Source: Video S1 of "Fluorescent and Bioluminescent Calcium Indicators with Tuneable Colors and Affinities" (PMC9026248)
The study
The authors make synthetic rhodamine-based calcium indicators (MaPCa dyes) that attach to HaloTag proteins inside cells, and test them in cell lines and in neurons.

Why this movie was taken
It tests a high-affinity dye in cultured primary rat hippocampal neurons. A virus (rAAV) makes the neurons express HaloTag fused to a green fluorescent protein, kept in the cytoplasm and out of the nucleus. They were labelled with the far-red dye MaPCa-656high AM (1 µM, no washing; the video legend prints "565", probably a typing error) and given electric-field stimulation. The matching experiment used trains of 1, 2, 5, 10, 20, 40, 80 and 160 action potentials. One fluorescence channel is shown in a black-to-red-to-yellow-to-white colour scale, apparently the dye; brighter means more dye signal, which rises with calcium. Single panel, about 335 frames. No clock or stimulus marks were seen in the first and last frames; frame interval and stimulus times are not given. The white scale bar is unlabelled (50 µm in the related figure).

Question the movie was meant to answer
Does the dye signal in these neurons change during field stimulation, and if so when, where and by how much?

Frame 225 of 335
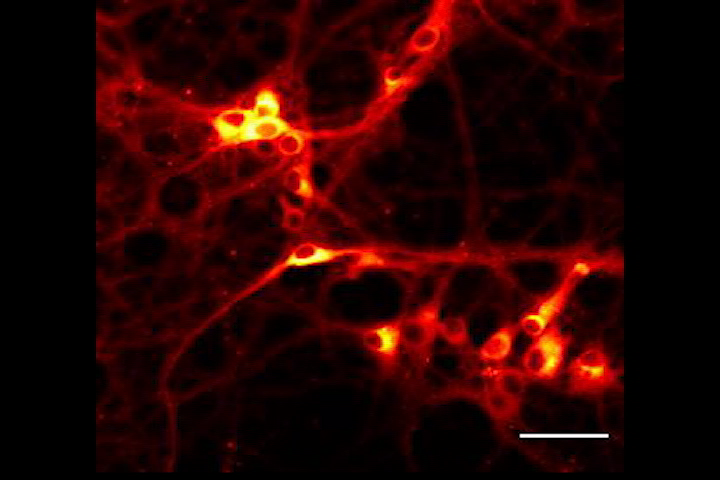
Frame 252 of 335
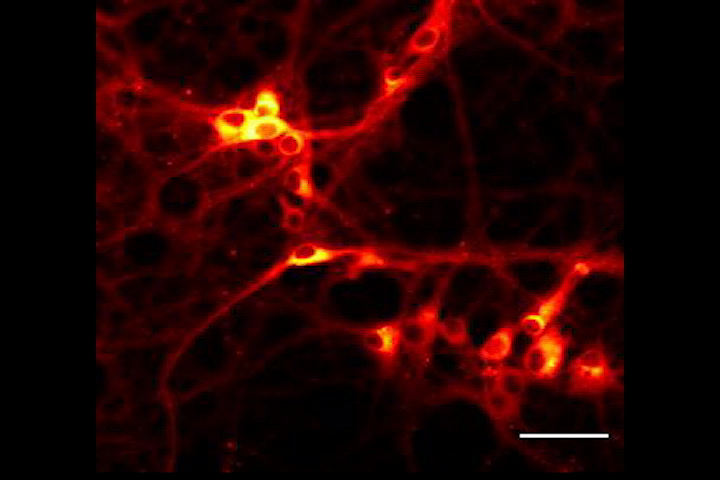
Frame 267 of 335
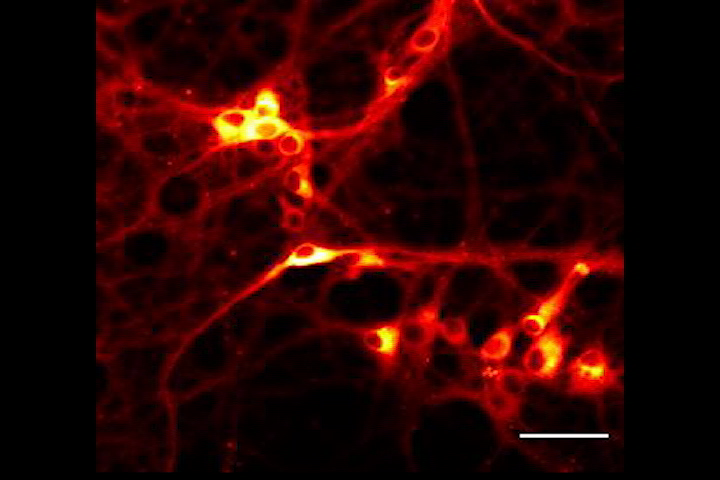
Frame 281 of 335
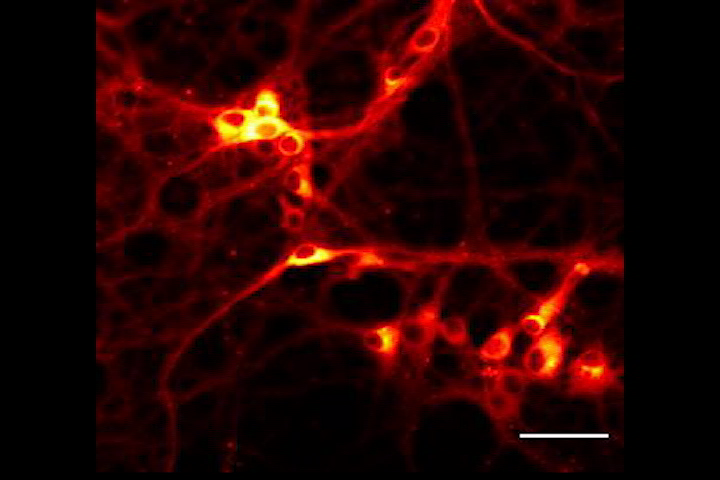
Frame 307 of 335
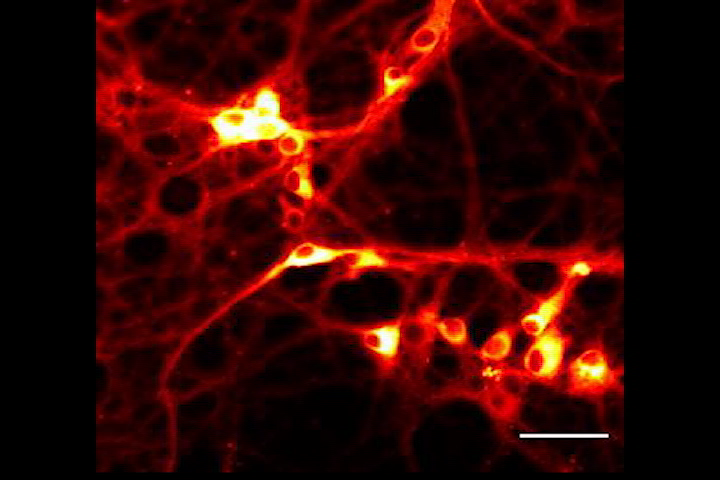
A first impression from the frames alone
The spindle-shaped neuron barely responds to five volleys, then responds strongly and hardly recovers. Seen: per the notes it gains under 20% in the first five volleys and about half or more from the sixth. It is the slowest to fall, and at frames 321 and 335 its soma and adjoining processes remain much brighter than before frame 258. Inference: a threshold-like start with slow decay could come from strong calcium buffering that becomes saturated, failure to fire in short trains, mitochondrial release, or firing that outlasts the train. Its high resting signal could instead mean that its dye is partly saturated or that the display compresses its changes.

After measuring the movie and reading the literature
One neuron ignores short trains, then stays bright
In one movie, one of 19 neuron cell bodies measured hardly responds to trains of 1 to 20 electrical pulses, jumps at 40, and after 160 stays bright until the movie ends about 22 seconds later, while the other 18 brighten in step with pulse number; the cause is untested.

The cause of this pattern cannot be tested here: there is no voltage recording, cell marker, low-affinity dye or repeat. What can be tested is whether the pattern is real, and it is, in one cell.

The movie holds eight volleys matching the paper's 1 to 160 action-potential series at 80 Hz with glutamate receptors blocked. Of 19 somata measured without background subtraction, 18 have a 20- to 40-pulse response ratio of 0.50-0.79; the spindle-shaped neuron has 0.09. Among 60 automatically chosen spots the three lowest are its two ends and its proximal dendrite. Its soma rises 1, 3, 5, 10 and 12% for 1 to 20 pulses and 55% at 40; with local background removed the first five are 0-2%. That subtraction alone would not be proof, since it also silences a ring-shaped cell that is ordinary without it.

Recovery is also unusual. After 80 pulses the soma stays near peak for a few frames and then falls, settling by about frame 285. After 160, 73% of the rise remains when the movie ends, about 22 s later, in pixels that never clip; the other 18 somata keep 3-34%. 'Hardly recovers' is therefore right only for the last train, and a few neighbours also recover incompletely.

High resting calcium with dye saturation could shrink early responses and flatten the late top, but with the published affinity it predicts a ratio near 0.68. It may contribute; it does not make the threshold. A saturable sink in the soma, buffer proteins or mitochondria, would cover both the late start and the slow fall. I first took the graded response of the lower-left process as evidence that the cell fires in every train. A further test weakens that: near the soma the early signal lies to one side of the cell's own process, so other neurites supply part of it. Failure to spike in short trains is thus nearly as likely. Persistent firing, known in some interneurons, could lengthen the tail but not explain the silence.

The paper plots only averages of at least 50 cells (Fig. 4b, Fig. S13c) and mentions no such cell. The nearest printed results are barrage firing in interneurons and dendrite-first calcium rises in the same kind of culture. What remains new is a single striking neuron of unknown type and health.

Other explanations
1. Spike failure in short trains, or spikes not reaching the soma, about 0.3. For: near-zero soma; early signal beside it is partly from other neurites. Against: a 40-pulse train at 80 Hz begins as a 20-pulse train, so recruitment must come late; does not itself explain the long tail.

2. Firing outlasting the train or a plateau potential, about 0.15. For: plateau then fall after 80 AP; known in some interneurons with glutamate receptors blocked, as here (NBQX, APV). Against: far process holds no plateau after 80 AP; barrage firing in piriform neurogliaform cells needed 437 +/- 27 spikes versus 318 in total here; does not explain silence.

3. Stressed or injured cell, about 0.1. For: stepwise base, high resting signal. No viability marker.

4. High resting calcium with dye saturation as the whole cause, about 0.07. With KD 0.58 uM and 6-fold range, resting calcium of 0.5-0.7 uM predicts small early responses but a 20/40 ratio of 0.67-0.70, not 0.09-0.12. It may flatten the late top and exaggerate the slow fall, so true calcium may recover sooner.

5. Display clipping, about 0.03. Resting pixels unclipped; equally bright somata (F0 484-563) have ratios 0.71-0.79, though those are heavily clipped at 40 AP; less clipped ones (F0 324-334) give 0.50-0.64. Never-clipped spindle pixels keep both features.

6. Over-subtraction of background: rejected for the threshold, since the unsubtracted ratio shows it.

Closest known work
Nearest for threshold plus long tail: PMC3952511 (passages read): mouse neurogliaform and fast-spiking interneurons integrate hundreds of spikes and then fire for about 10-36 s. Same: activity-dependent onset and tail. Differs: slice patch clamp, more spikes, normal spiking before onset.
PMC12650491 (passages read): hippocampal neurogliaform cells fire persistently via T-type channels despite APV, CNQX and picrotoxin. Differs: no calcium imaging or pulse series in the passages read.
Nearest preparation: PMC9795003 (passages read): cultured rat hippocampal pyramidal cells under field stimulation; dendrites rise before soma, ER adds calcium only in long trains (50 vs 15 pulses at 9 Hz). Differs: sub-second delays; short trains do evoke responses.
PMC9604040 (passages read): mitochondrial calcium outlasts the cytosolic event in these neurons; but CCCP did not change cytosolic kinetics there, which is against mitochondria as a general cause.
PMC12386940 (passages read): GABAergic neurons with buffer proteins show smaller global calcium rises in hypoxia. Differs: injury, not trains.
Left as new: one cell whose soma is nearly silent to 20 APs, jumps at 40 and stays high. Ten searches, open-access abstracts only, so absence is weakly tested.

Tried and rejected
Display clipping and dye saturation as the source of the threshold. Drift, repeated frames. Split of a peak across frames: the 3-frame integral gives the same result. A general link between weak early response and slow decay: none in 45 unclipped spots (rho = -0.05, p = 0.74). Ring cell at (285-290,143-152) as a second example: background-subtracted it looks silent, but its unsubtracted ratio is 0.58. Dendrite gradient as proof that the cell fires in short trains: weakened by the lateral shift of the early signal. Searches exhausted.

